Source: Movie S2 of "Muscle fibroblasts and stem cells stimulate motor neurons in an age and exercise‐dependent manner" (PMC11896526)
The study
The authors take muscle stem cells and muscle fibroblasts from biopsies of human donors differing in age and exercise habits, culture them, or medium conditioned by them, with motor neurons from embryonic day 14 rats, and examine how the neurons respond.

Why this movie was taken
It belongs to a preliminary check of whether human muscle cells and embryonic rat spinal cord neurons are compatible in one culture. Primary human muscle cells were differentiated into myotubes (multinucleated muscle cells) and cultured with explants of embryonic rat spinal cord. It is a single panel. The image looks like transmitted light with an overall orange tint; no fluorescent marker is mentioned, and the colour is not said to report anything. Donor, age of the culture, frame interval, playback speed and scale are not given. No structures are labelled, and the paper does not say where, or whether, the explant is in view.

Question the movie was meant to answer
How do the human myotubes behave over time when cultured with rat spinal cord explants, and do different parts of the field behave alike or differently?

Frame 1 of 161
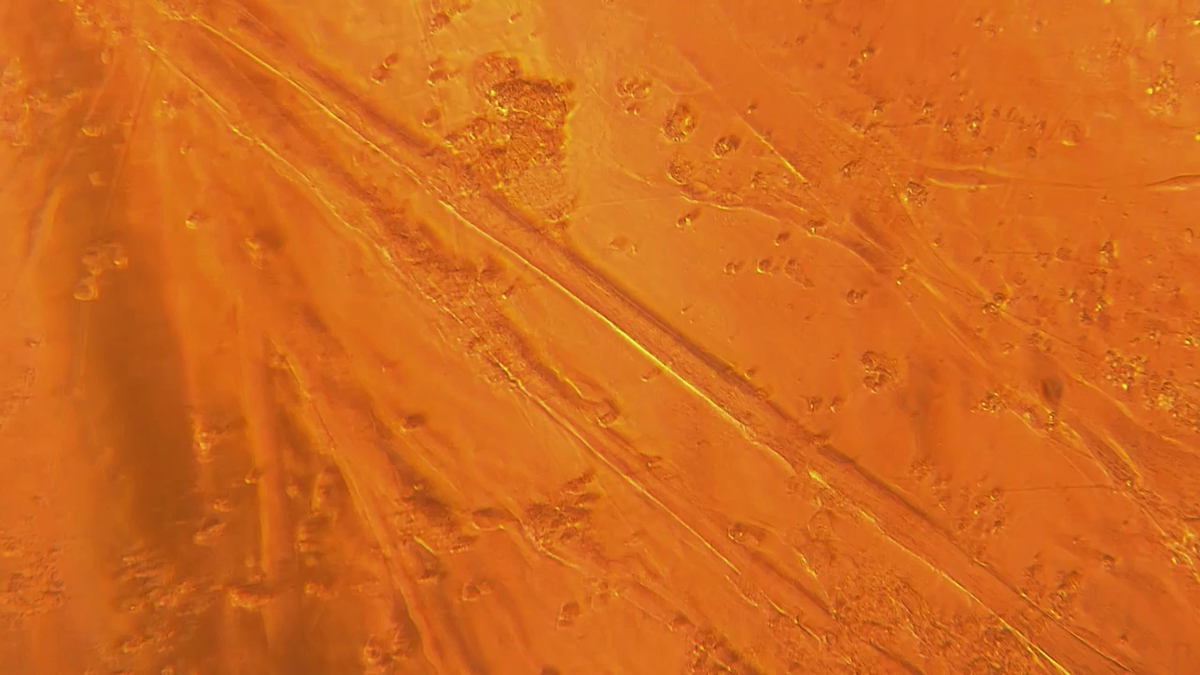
Human myoblasts, once differentiated, have fused end to end into myotubes: long syncytia that share one cytoplasm and assemble sarcomeres. Two of them probably make up the long, parallel, smooth-edged cylinders running diagonally through this culture, with thinner, more tapered cells, perhaps younger myotubes, unfused myoblasts or fibroblasts, fanning out beside them and at the far side. Refraction at the cell edges makes the contrast, so nothing here reports identity, calcium or voltage.

In such co-cultures generally, motor axons grow out of the spinal cord explant, contact myotubes and release acetylcholine; receptors depolarise the membrane, calcium leaves the sarcoplasmic reticulum and the sarcomeres shorten. Aneural human myotubes usually twitch little, whereas innervated ones can contract repeatedly, although some contract spontaneously. The movie therefore asks whether these myotubes move, and whether they do so together, as a shared nerve input or mechanical coupling would produce, or independently.

At this moment the large myotubes lie straight and extended, apparently anchored beyond the field, with no obvious contraction knots or blebbing. Granular clumps and rounded bodies lie on and between them, probably dead cells and debris, though some could be explant-derived. Fine processes cross the gaps but cannot be called axons by shape alone. One still frame cannot show whether any fibre is active.

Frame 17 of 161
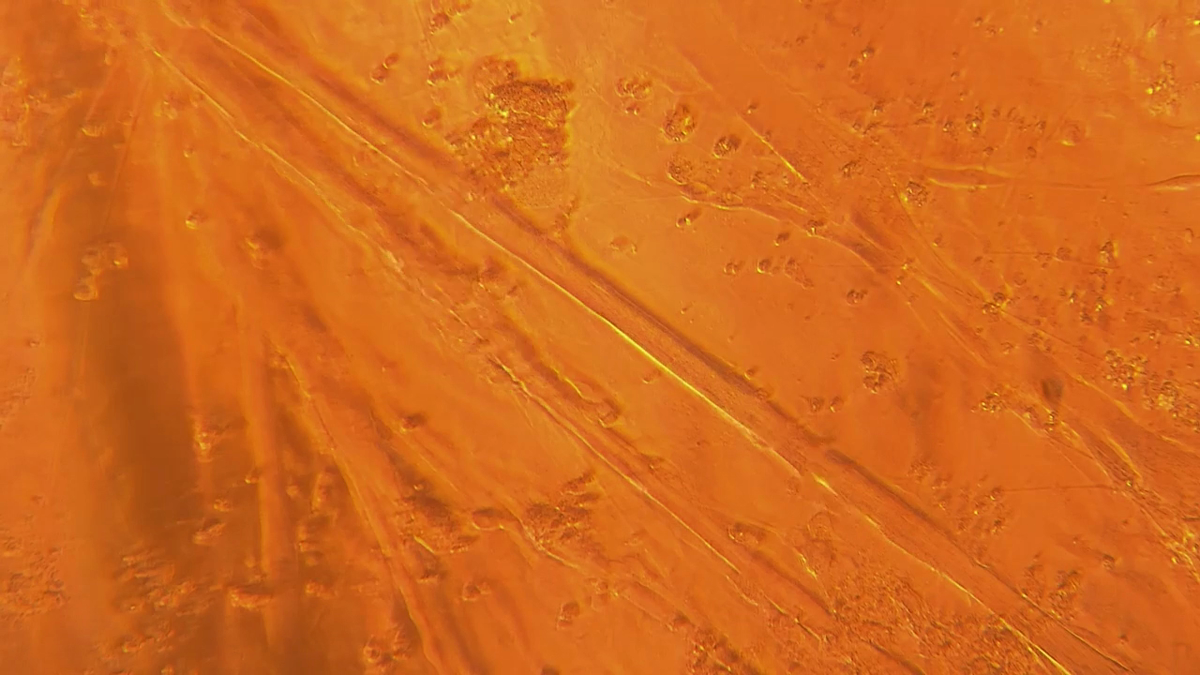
The paired large myotubes stay still and extended through most of this interval, then abruptly move near its end, most likely the start of a twitch. Their edges and the granular material between them slide a short way along the fibre axis, and that texture smears, as it would if the fibres moved during the exposure. The side of the neighbouring clump that touches the myotube is disturbed while its far side holds still, so the fibre is probably tugging on attached material. The thin cells and rounded bodies across the field keep their positions, which argues against a stage shift or fluid flow.

Such a sudden, axial movement fits calcium release driving sarcomere shortening, and suggests these fibres have working contractile machinery. Both large myotubes seem to move together, but one may be dragging the other. Whether a rat axon triggered it or the muscle fired spontaneously cannot be told; nor can it yet be told whether the fibres relax back.

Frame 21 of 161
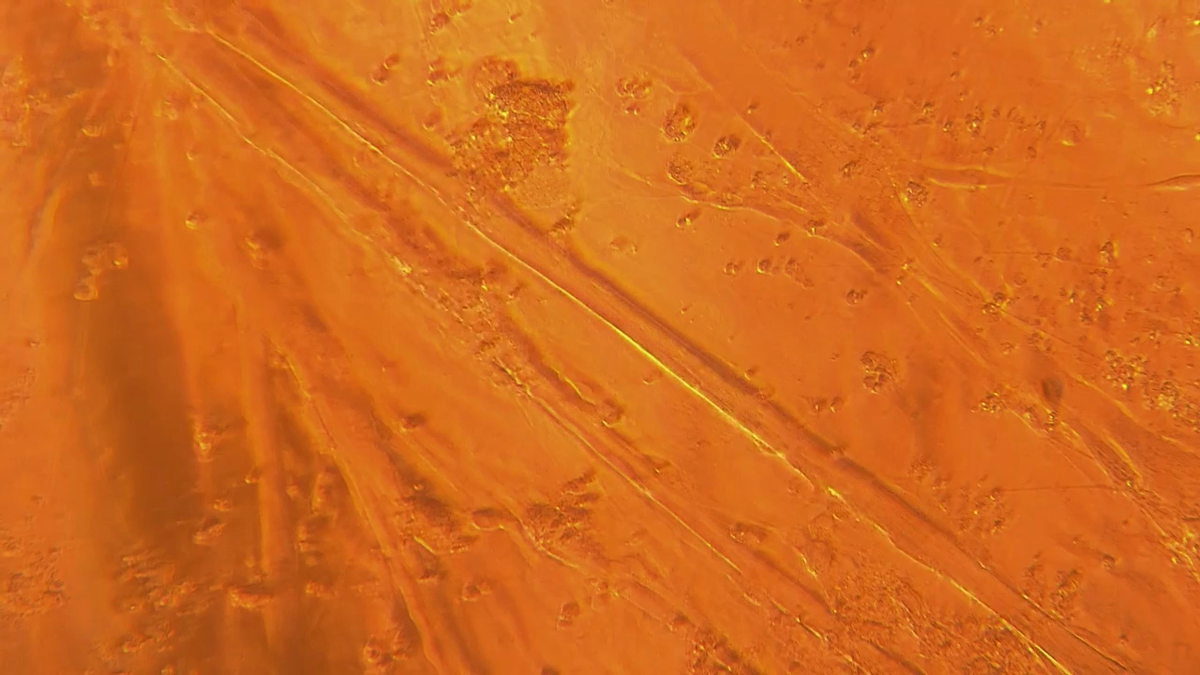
The paired myotubes are still shortening. Their edges and the granular material along the second fibre keep sliding the same way as at the onset, away from the end nearer the clump. They decelerate, and by the current frame they have nearly stopped. Most of the travel happens here: the larger fibre goes from about a third of its present displacement to the full amount. The clump's near side stays dragged the same way.

The far stretch of the larger fibre, beyond its kinks, shows that this is contraction and not passive sliding. The kinks move a long way while points farther along hardly move, so the fibre between them becomes shorter. Crossbridges there are probably pulling the rest of the fibre toward a firm far attachment, and the part near the clump travels almost as one piece. A fast rise that slows as it completes fits sarcomeres shortening against increasing elastic load after a burst of calcium release, although calcium is not visible.

The two fibres move almost together, while the open dish surface between them, the thin cells and the rounded bodies stay put. The activity is therefore local to the pair. Whether both fibres are active, or one drags the other out of view, is still open.

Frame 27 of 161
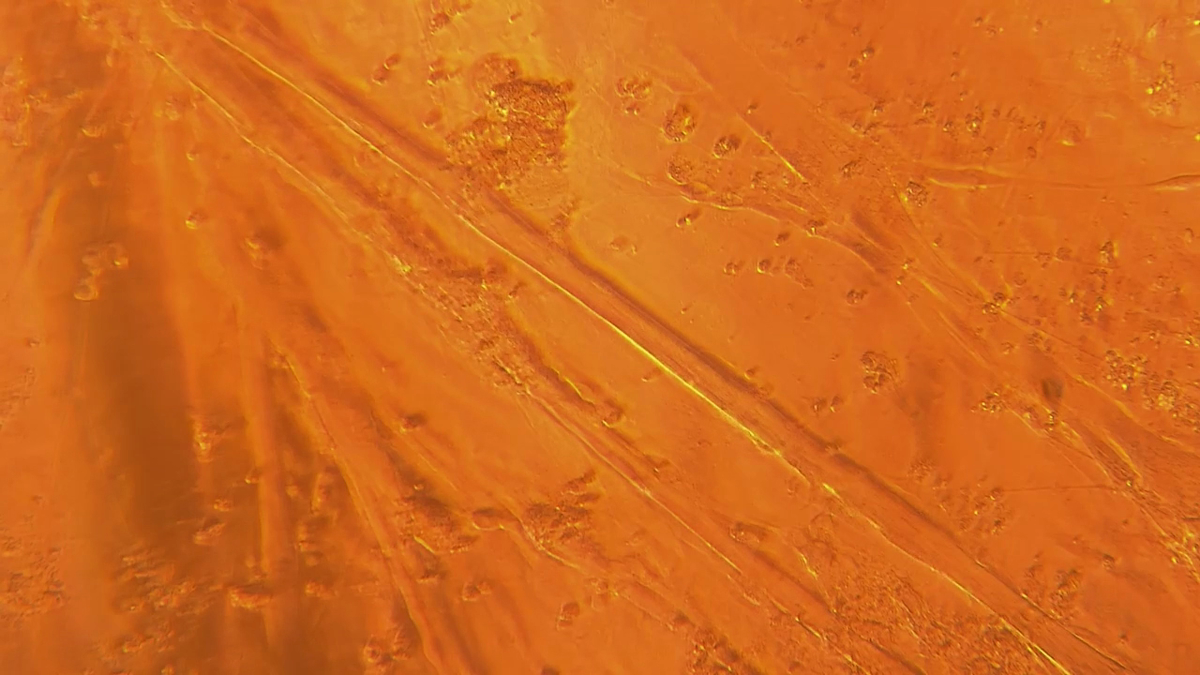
The paired myotubes reach full shortening, hold it for a frame or two, and then begin to relax. The last of the slide away from the clump end is very small and is followed by a short plateau. The larger fibre's kinks then start back toward the clump end, recovering about a third of their travel by the current frame. The granular material on the second fibre has recovered only about an eighth. The clump's near side, which had been dragged along, springs most of the way back.

The plateau probably marks the time when crossbridge force balances the elastic pull of titin, the cytoskeleton and the attachments. As SERCA pumps return calcium to the sarcoplasmic reticulum and crossbridges detach, that elastic pull wins and draws the fibres out again.

The larger fibre starts back before its partner. If one were rigidly tied to the other, they should return in step, so this weakens simple dragging and suggests that each fibre has its own contraction or its own mechanical load. The thin cells and rounded bodies stay still.

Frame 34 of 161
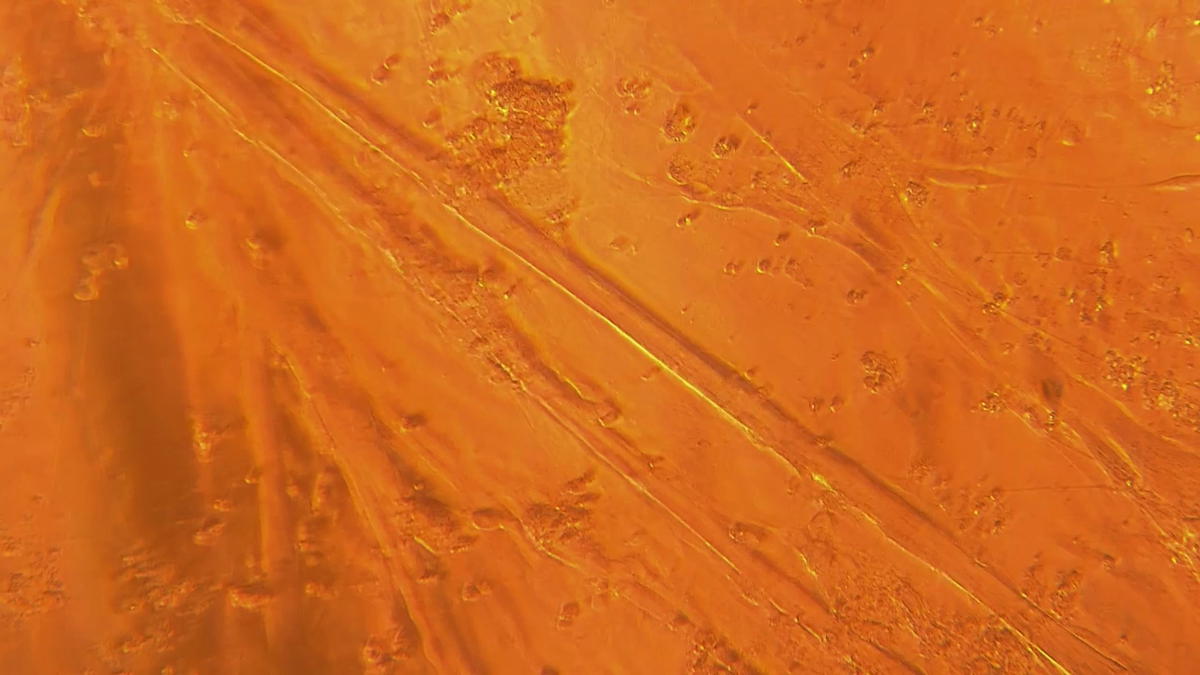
The paired myotubes relax. Both slide steadily back toward the end nearer the clump, fastest early in the interval and then more slowly. By the current frame the larger fibre has recovered more than four fifths of its shortening and the second about three quarters. The clump's near side is back at its starting place.

This is the return stroke of the contraction just seen, not a new one: it retraces the same path in reverse and takes roughly twice as many frames as the shortening did. Slow relaxation after fast shortening is typical of muscle, because force falls only as fast as calcium is cleared and crossbridges let go, and is probably slower in immature myotubes with poorly developed sarcoplasmic reticulum. Friction from the material attached to the fibres could slow it as well.

The larger fibre again leads and its partner lags by a frame or two. The thin cells and rounded bodies across the field stay still, so the whole cycle of shortening and lengthening has been confined to this pair.

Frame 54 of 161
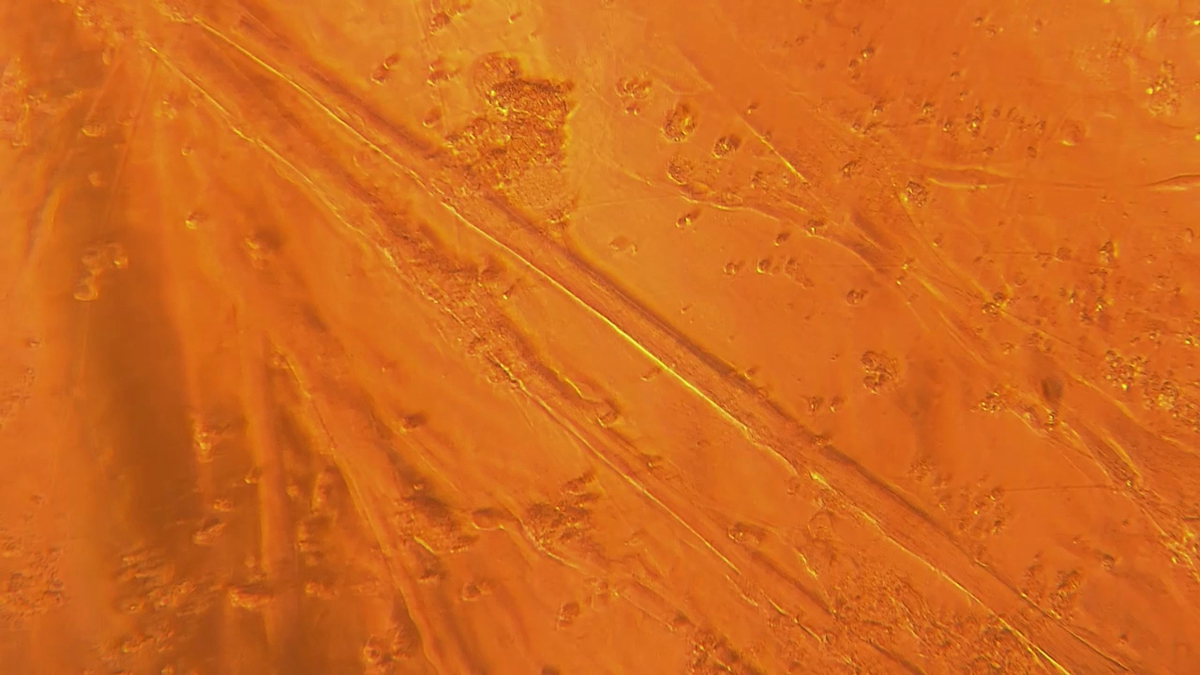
The paired myotubes finish relaxing and rest. They creep a little further toward the clump end, ever more slowly, and start no new contraction. They stop about a tenth of the excursion short of where they lay before it, so the return is nearly but not quite complete.

A fast recoil followed by a slow tail fits elastic elements, probably titin and the far attachments, pulling against viscous material and shifted debris. A little residual calcium with a few cycling crossbridges could look alike; without a calcium or force signal the two cannot be separated. The small permanent offset could also be attached material that slipped.

Holding this long argues against rapid repeated firing or a lasting contracture. The clump, the thin cells and the rounded bodies also stay put. One complete contraction and a long pause do not yet tell sparse nerve input from spontaneous firing.

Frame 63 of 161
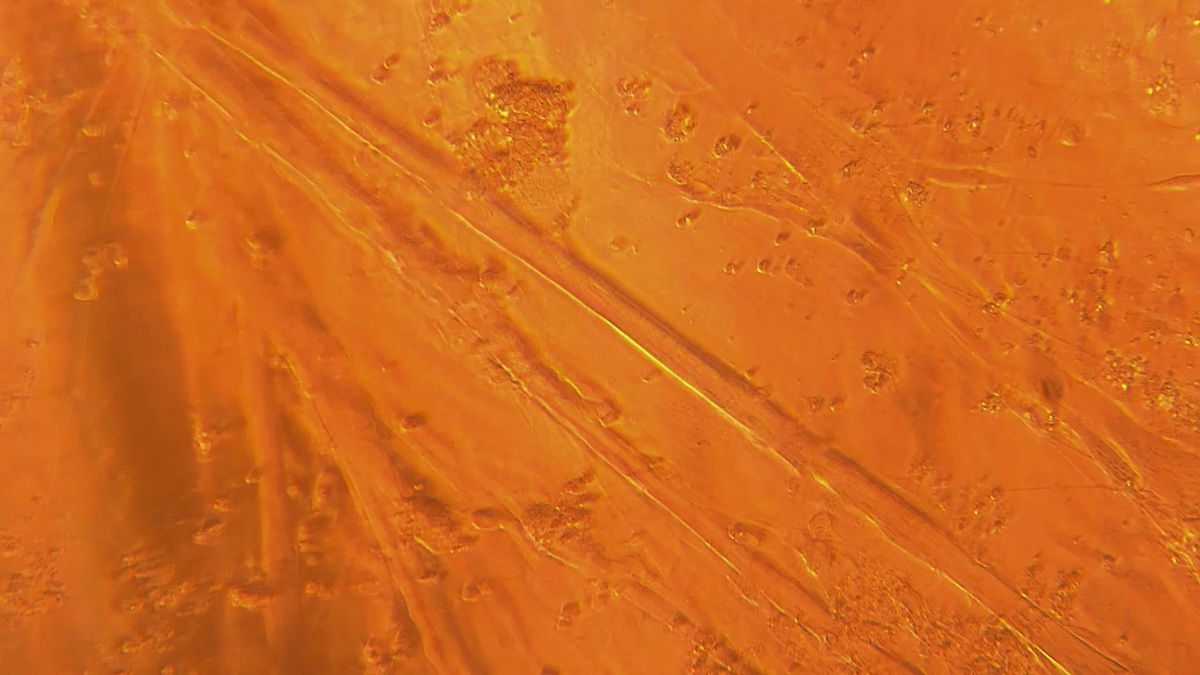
The paired myotubes rest for nearly the whole interval, then begin a second contraction just at the current frame. Both fibres jump away from the end nearer the clump, the same direction as the first contraction. The larger fibre has covered about a quarter of the excursion it made then, and its partner a little under half. The clump's near side is dragged by nearly as much as at the height of the first contraction, while its far edge holds.

So rapid a start after a long pause fits a fresh burst of calcium release and crossbridge cycling, not continued creep. The two fibres start within a frame of each other. A shared axon, electrical coupling or mechanical coupling could each produce that.

This onset comes 46 frames after the first. Recurrence in the same direction and the same fibres rules out a chance knock, and the thin cells and rounded bodies remain still, but either nerve input or the muscle's own excitability could set the timing.

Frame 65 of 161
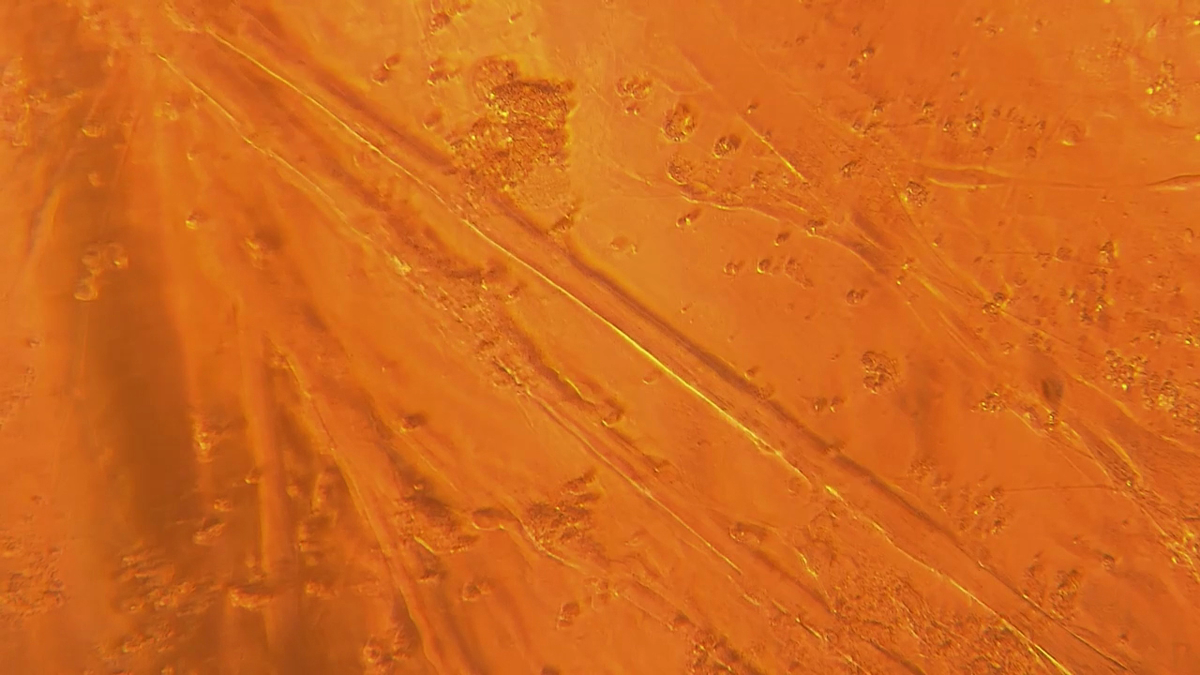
The paired myotubes are in the middle of their second shortening. In only two frames both fibres slide much further away from the clump end: the larger reaches about three quarters of its full excursion in the first contraction, and its partner nearly all of it. The kinks on the larger fibre are still moving. Crisper texture does not mean they have stopped, because the image is refreshed by the video compression at this frame.

The far stretch of the larger fibre moves much less than its kinks, so the fibre between them is again shortening. Crossbridges there probably take up the same length as before, which suggests a similar number of sarcomeres is recruited and that calcium release is strong enough to repeat the response.

The second fibre is closer to its own limit than the larger one, so the two are not locked together even though they started together. The clump's far side, the thin cells and the rounded bodies stay still.

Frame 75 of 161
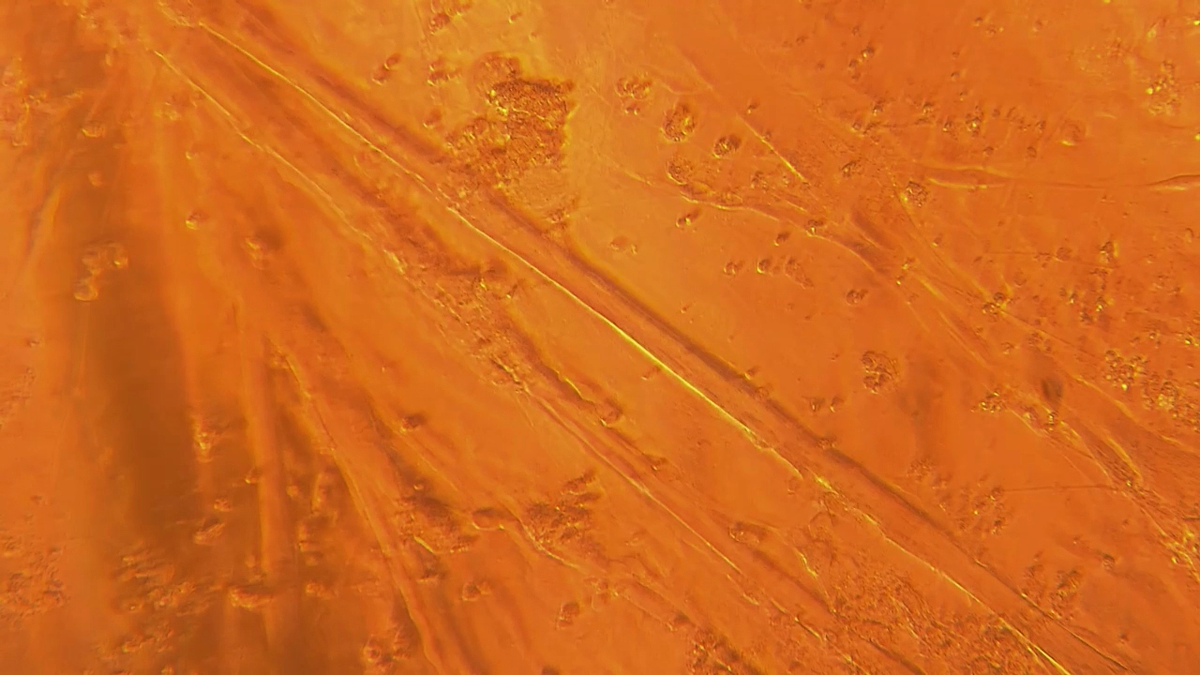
The paired myotubes complete their second contraction and are now relaxing. They slide a little further away from the clump end, hold full shortening for a few frames in the middle of the interval, and then return toward the clump end over the last few frames. By the current frame the larger fibre has recovered about three quarters of its travel and the second a little over two fifths. The clump's near side is already back in place, its far edge never having moved.

The peak reached is almost the same as in the first contraction, as expected if each burst of calcium saturates a similar set of sarcomeres or if the attachments set the limit. The step toward the clump is therefore the elastic return as crossbridges detach, and not a new contraction.

The larger fibre again relaxes first, its partner following about two frames later. That repeated lag suggests the second fibre clears calcium more slowly or works against more friction from its coat of granular material. The thin cells and rounded bodies on the far side stay still.

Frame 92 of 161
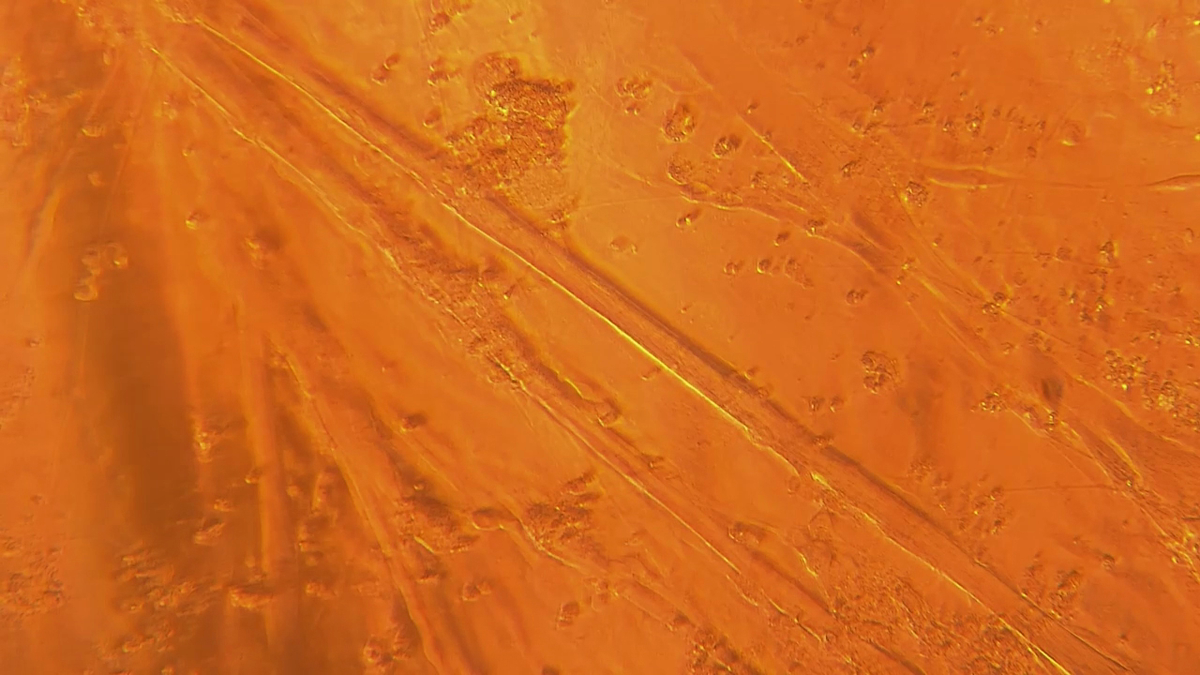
The paired myotubes finish relaxing from their second contraction and come to rest. Both fibres slide the last part of the way toward the clump end, mainly in the first several frames, and then creep so slowly that they are practically still. Neither fibre starts a new contraction in this interval, and the clump's near side stays in place.

The second fibre covers more of this remaining distance because it was the later of the two to begin relaxing. Once settled, both lie close to the position they held before this contraction. That makes it the rest length, to which titin and the attachments return the fibres when crossbridges let go.

The fibres have thus made two complete cycles of fast shortening, brief hold and slower lengthening, with a quiet pause after each. The thin cells and rounded bodies on the far side remain still, so nothing else in view is active.

